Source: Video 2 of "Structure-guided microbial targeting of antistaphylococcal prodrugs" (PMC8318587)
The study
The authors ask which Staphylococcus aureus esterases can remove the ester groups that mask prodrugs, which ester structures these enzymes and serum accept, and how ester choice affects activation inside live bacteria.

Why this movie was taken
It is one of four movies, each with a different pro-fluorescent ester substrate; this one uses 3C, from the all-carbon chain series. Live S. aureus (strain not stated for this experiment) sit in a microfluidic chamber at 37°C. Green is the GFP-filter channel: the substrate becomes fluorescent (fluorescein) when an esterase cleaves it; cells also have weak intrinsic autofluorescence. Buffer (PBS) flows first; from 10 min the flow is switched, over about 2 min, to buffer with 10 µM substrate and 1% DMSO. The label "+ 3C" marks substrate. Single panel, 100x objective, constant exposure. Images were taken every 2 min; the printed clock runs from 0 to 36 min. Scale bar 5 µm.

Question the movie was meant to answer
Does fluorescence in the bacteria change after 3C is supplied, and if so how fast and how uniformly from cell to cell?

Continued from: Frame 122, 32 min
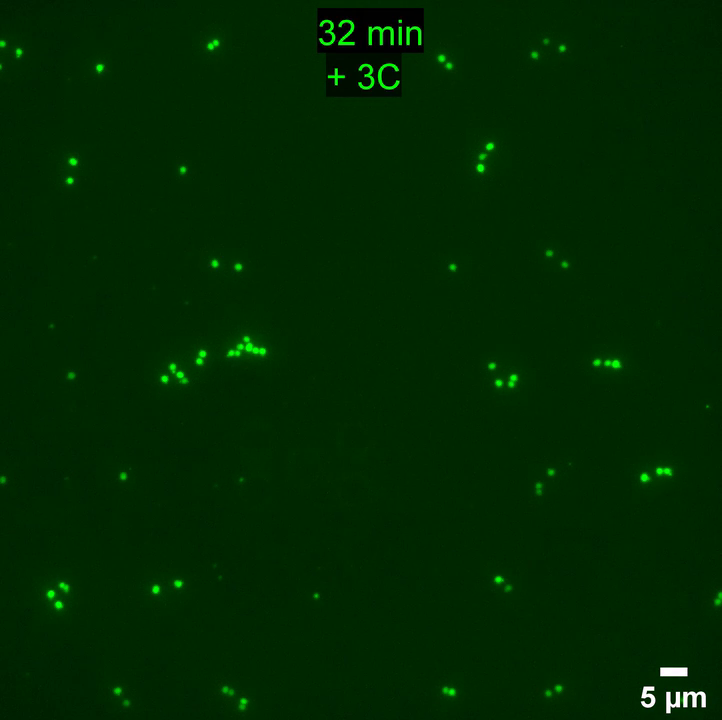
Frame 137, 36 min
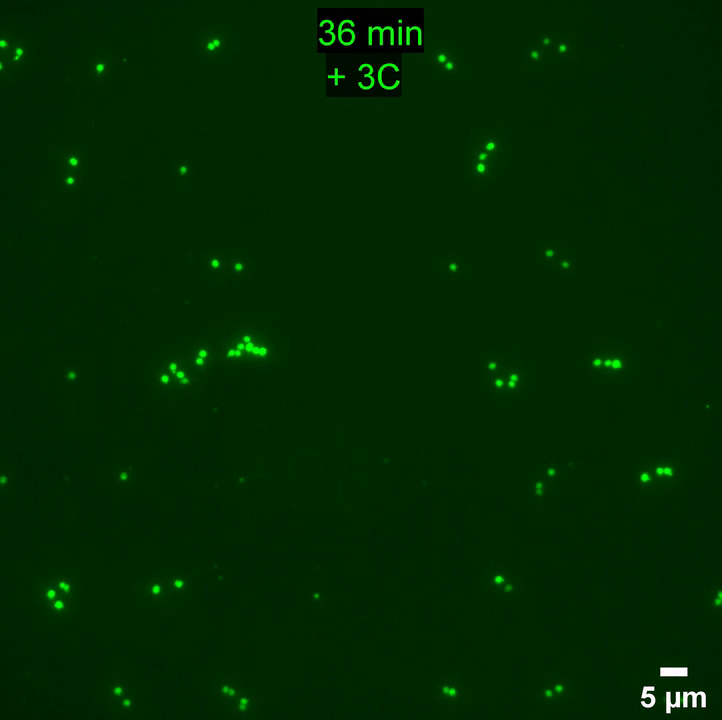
The cocci are approaching a steady state but still creep upward: from 32 to 36 min the typical cell gains only about 4%, and the bright large cluster changes little. With 3C still flowing, hydrolysis is probably almost balanced by leakage and bleaching, although slowing esterase activity or falling internal pH, which dims fluorescein, could contribute, and display saturation still masks gains in the brightest cells. Fluorescein is known to leak readily from cells (PMC7729466). An isolated point lodged on bare surface since 18 min has lost about half its signal, so bleaching may be appreciable, unless the particle is dissolving; cells that hold steady are then probably still making product.

The slower cells gain most, and about half of the dimmest third rise by more than 10%. Catching up is not universal: the weak partner of one pair has stopped at well under half its neighbour's signal, and the loose pair remains dim, so some cells may have lower plateaus and not merely later starts.

A spot on bare surface vanishes by 34 min and others appear by 36 min, as expected for particles exchanged by flow; the compact arrival from 30 min stays.

Overall, 3C activation is clear by about 4 min after the switch begins, rises over roughly 20 min and is uneven between cells. Without an esterase-mutant comparison, this movie cannot name the enzyme responsible.

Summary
*S. aureus* converts 3C into fluorescein when the ester substrate crosses the membrane and esterases cleave it, so each coccus's signal reflects uptake, hydrolysis and product retention together. From 0 to 10 min in PBS, the cells showed only faint autofluorescence, probably flavins, with no sustained rise. At 12 min, as the switch to 3C finished, nearly all cells had gained a little, typically about a fifth. From 14 min they brightened stepwise across the cell body, reaching about three times baseline at 18 min and four times at 22 min. By 28 min some slower cells were catching up, and from 28 to 36 min the typical cell crept up by only about 2% per 2 min.

That near-plateau probably means that release is almost balanced by leakage and bleaching; fluorescein is known to leak readily from cells (PMC7729466). Falling enzyme activity, acidification of the cytoplasm or display saturation could contribute. The surrounding fluid stayed nearly dark, consistent with product held in cells and any escaping product being swept away. The bacteria remained attached and none visibly divided.

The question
Yes, the bacteria brighten after 3C. The rise is detectable across the population at 12 min, clear in most cells by 14 min, about half complete 10 min after the switch begins (roughly 6 to 14 min in different cells), and nearly level after about 20 min. It is almost universal but uneven: by 36 min most cells have reached at least four to ten times baseline, with the large cluster and several small groups bright, while a loose pair, one weak pair member and some singles remain much dimmer. Two faint, small objects present from the start never brighten; they are probably not cells, though inactive cells cannot be excluded.

The movie answers the question clearly for the occurrence of a change, and partly for speed and uniformity, because 2 min sampling, focus and display saturation, which affects about a third of cells by 28 min, limit precision. The companion 9C movie, with another substrate from the same series, shows no rise after its switch, so solvent or the flow change alone is an unlikely cause. In the companion 1O movie the cells reach their full signal by the first image after the switch, but the fluid brightens too; with 5O most of the rise comes within about 4 to 8 min. 3C is therefore a comparatively slow signal. This movie cannot separate uptake from hydrolysis or identify the esterase.

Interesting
1. The middle coccus in each of two trios lags its outer neighbours at 22 min and gains by 36 min. Contact may reduce exposed surface and slow uptake. Confidence is low: only two trios, and these cells already looked slightly fainter before 3C. Test: compare initial rates with contact number in many cells, using focal stacks and a membrane label.

2. Baseline signal only weakly predicts activation (rank correlation with the final signal about 0.36). One loose pair and one single coccus start as bright as many others yet stay dim, so variation in permeability, esterase content, efflux or viability is likelier than flavin content. Confidence is moderate. Test: tagged GloB and FrmB, a viability dye and a pH reporter in the same cells.

3. Small isolated points appear away from cocci after the switch; one vanishes, and several stay but slowly fade instead of brightening like cells. The 9C movie gains almost none, so they may be specific to 3C, as precipitate or product-bearing debris, rather than due to solvent; the compact arrival at 30 min could still be a loose coccus. Confidence is moderate for flow-borne material, low for its identity. Test: flow 3C, or DMSO alone, through an empty chamber, with phase contrast.

